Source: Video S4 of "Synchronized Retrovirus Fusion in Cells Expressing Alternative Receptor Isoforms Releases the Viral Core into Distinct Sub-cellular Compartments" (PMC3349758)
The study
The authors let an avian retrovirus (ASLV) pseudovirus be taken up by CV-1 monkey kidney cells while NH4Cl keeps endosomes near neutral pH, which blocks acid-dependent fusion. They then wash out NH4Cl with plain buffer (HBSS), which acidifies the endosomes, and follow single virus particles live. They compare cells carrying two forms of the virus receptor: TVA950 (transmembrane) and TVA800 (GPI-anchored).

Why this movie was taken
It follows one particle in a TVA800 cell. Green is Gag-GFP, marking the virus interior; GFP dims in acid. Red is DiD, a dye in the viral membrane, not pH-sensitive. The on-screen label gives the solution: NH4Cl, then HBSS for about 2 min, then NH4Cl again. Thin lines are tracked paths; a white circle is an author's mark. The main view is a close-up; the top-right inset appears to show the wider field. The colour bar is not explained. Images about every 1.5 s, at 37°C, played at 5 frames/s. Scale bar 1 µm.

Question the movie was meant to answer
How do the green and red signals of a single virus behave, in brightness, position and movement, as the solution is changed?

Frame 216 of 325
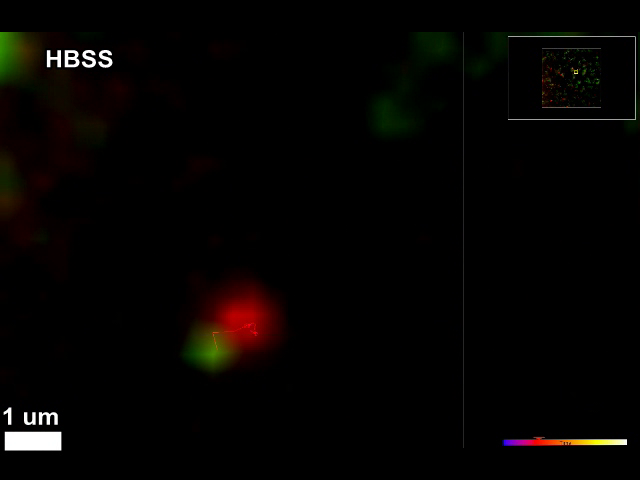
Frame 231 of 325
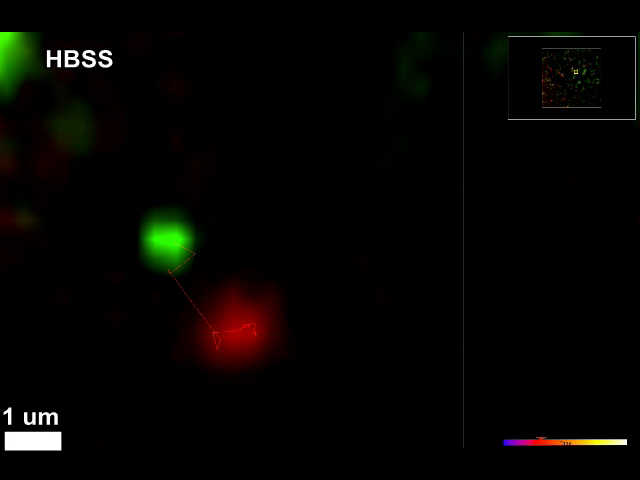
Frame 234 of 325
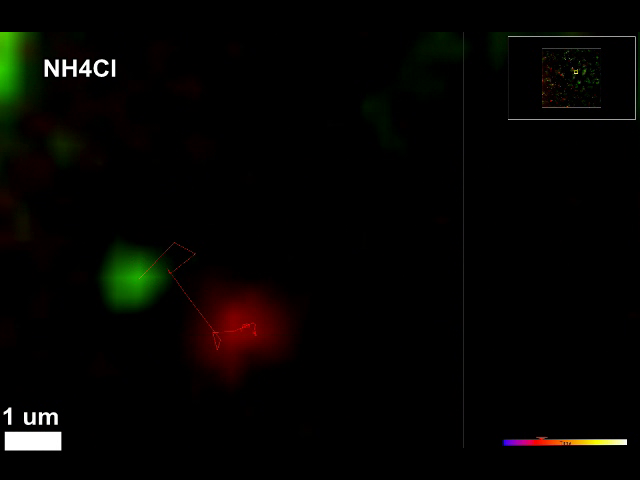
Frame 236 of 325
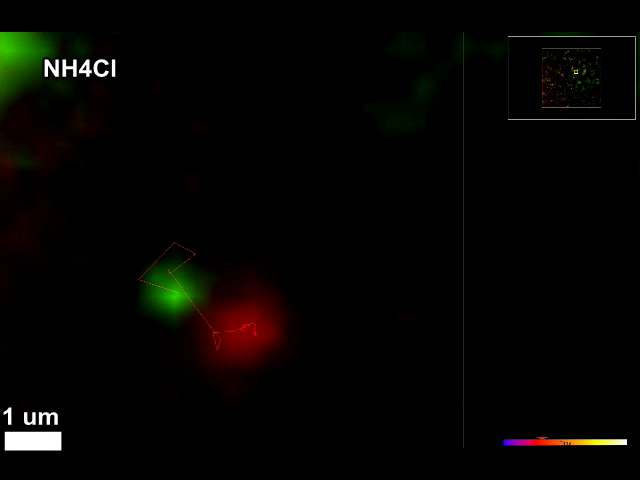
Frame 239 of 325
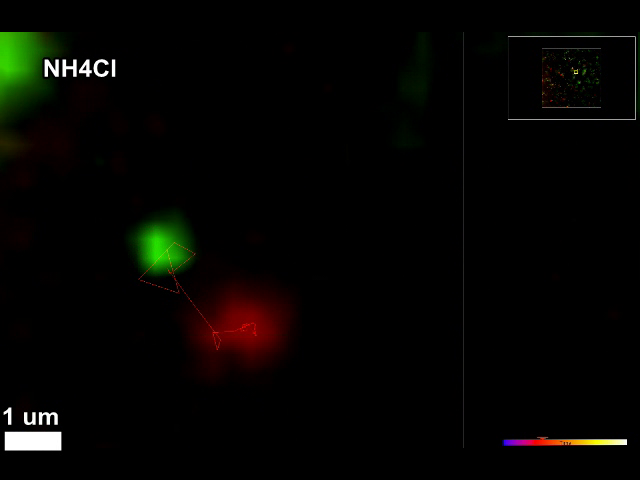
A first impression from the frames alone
The core parts from its envelope while Gag-GFP is still acid-dim. In HBSS, Gag-GFP moves off DiD over a few images and leaves almost none behind, yet it stays at the dim level of the acidified virus for several seconds (216-226). A core released into cytosol should brighten at or before separation, because GFP regains fluorescence near neutral pH. Seen: separation without recovery. Inference: the core left its envelope but stayed in an acidic space, for example after fusion with a vesicle inside a larger endosome. The rival reading is two co-carried particles parting, the moving one unfused and poor in DiD.

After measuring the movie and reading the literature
Virus core leaves its membrane while still acid-dimmed
In one tracked virus (1 of 1 in the only TVA800 movie) the green core slips away from its red membrane during the acid pulse and stays dim for seven images, which is the very example the authors plot to argue that the core was freed into another acidic compartment; the movie shows the dim split but not which compartment it is.

Three tests that would settle where this core went cannot be run on the movie: a core marker blind to pH, a label on the endosome's membranes, and a fusion-inactive virus in the same cells. What follows is one particle in one movie, with seven images between the split and the recovery.

A core released straight into the cytosol should take on cytosolic pH. Here green and red overlap until about frame 209, then part by 40 px at 214 and over 100 px by 224. Green steps grow from 0.05 to 0.42 µm per image while red barely changes. Almost no green stays behind, and red on the moving spot is no more than bleed-through would give. The free spot stays as dim as the acidified virus, 66-68 units against 83-87 before, and it is not out of focus, since its width is unchanged. It brightens from frame 229, two images before the NH4Cl label.

The dim level is 0.4-0.5 of the recovered level. An unfused virus trapped in an endosome in S1 gives 0.41. By the paper's calibration, late cytosol should give about 0.85. The core also stays within 2.74 µm of the red body, which fits the large endosomes of these cells. An acidic space is therefore the better reading, at about 60%.

Several results speak against certainty. In Figure S6B, two of two particles in TVA950 cells are marked as splitting early, yet stay dim until NH4Cl returns, although the authors assign them to the cytosol. In S3 the TVA950 core is brighter just after its split, but falls back before rising again. Recovery to only half does not prove content loss, because the unfused virus in S1 does the same. A DiD-poor virion leaving an emptied neighbour remains possible. The intralumenal vesicle is untested here.

None of this is new. The source paper cites this movie for this point, plots this particle in Figure 2C, reports the pattern in nearly all of 18 TVA800 splits, and adds examples in Figures S5A and S6A and a TVA950 exception in S7. Its bulk assay supports a slow extra step in TVA800 cells, and its model has a vesicle within an endosome. The nearest other paper I opened describes a similar two-step entry for flaviviruses. Small inconsistencies remain: swapped labels in Figure 2A, a longer dim interval in Figure 2C than in the movie, and a Figure 1 legend that places a TVA800 release in the cytosol.

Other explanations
1. Cytosolic release with GFP slow to recover or a cytosol still acid in this cell: about 18%. For: the 2 of 2 dim TVA950 traces in Fig S6B. Against: a ratio matching the trapped virus, not the late cytosol.
2. Two co-carried particles parting, the mover unfused and DiD-poor beside an emptied DiD-bearing one: about 17%. For: S1-like quenching of an unfused virus gives the same ratio (0.41), and recovery does not prove content loss. Against: the mover's mobility jumps, whereas the paper's non-fusing and R99-treated particles move slowly. Not excluded.
3. Artefact: about 5%. Defocus is excluded by spot width. Repeated frames, clipping and the arrow overlay exist but do not create the split.
The rise before the label is probably loose labelling; S1's recovery follows its label.

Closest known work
PMC3349758 (opened): the source paper; same particle, same observation, same interpretation, with counts. Nothing is left as new except measurements on this file.
PMC3764215 (opened in passages): flavivirus particles fuse with small carrier vesicles inside endosomes and the nucleocapsid stays trapped for minutes. Same two-step idea; different virus, read by R18 dye and RNA assays, with no core seen parting from its membrane.
PMC3024281, PMC4065388, PMC3739801 (not opened; abstracts only): the first two image single ASLV particles through the two receptor forms; the third reports that HIV-1 fusion raises intraviral pH.

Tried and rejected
First tracking script failed; rewritten. Retained DiD on the moving spot: rejected, as red follows green. Defocus as the cause of dimness: rejected by spot width. Genuine recovery in HBSS before the label: not favoured, as labels are loose and Fig 2C places recovery at NH4Cl; the corner patch that also rises is too variable to prove it. Half recovery as proof of content loss: rejected, as unfused S1 does the same. My earlier statement that S3 clearly brightens at its split was narrowed after re-measurement. The automatic S2 trace locked on the scale bar and was discarded; S2 was judged by eye.

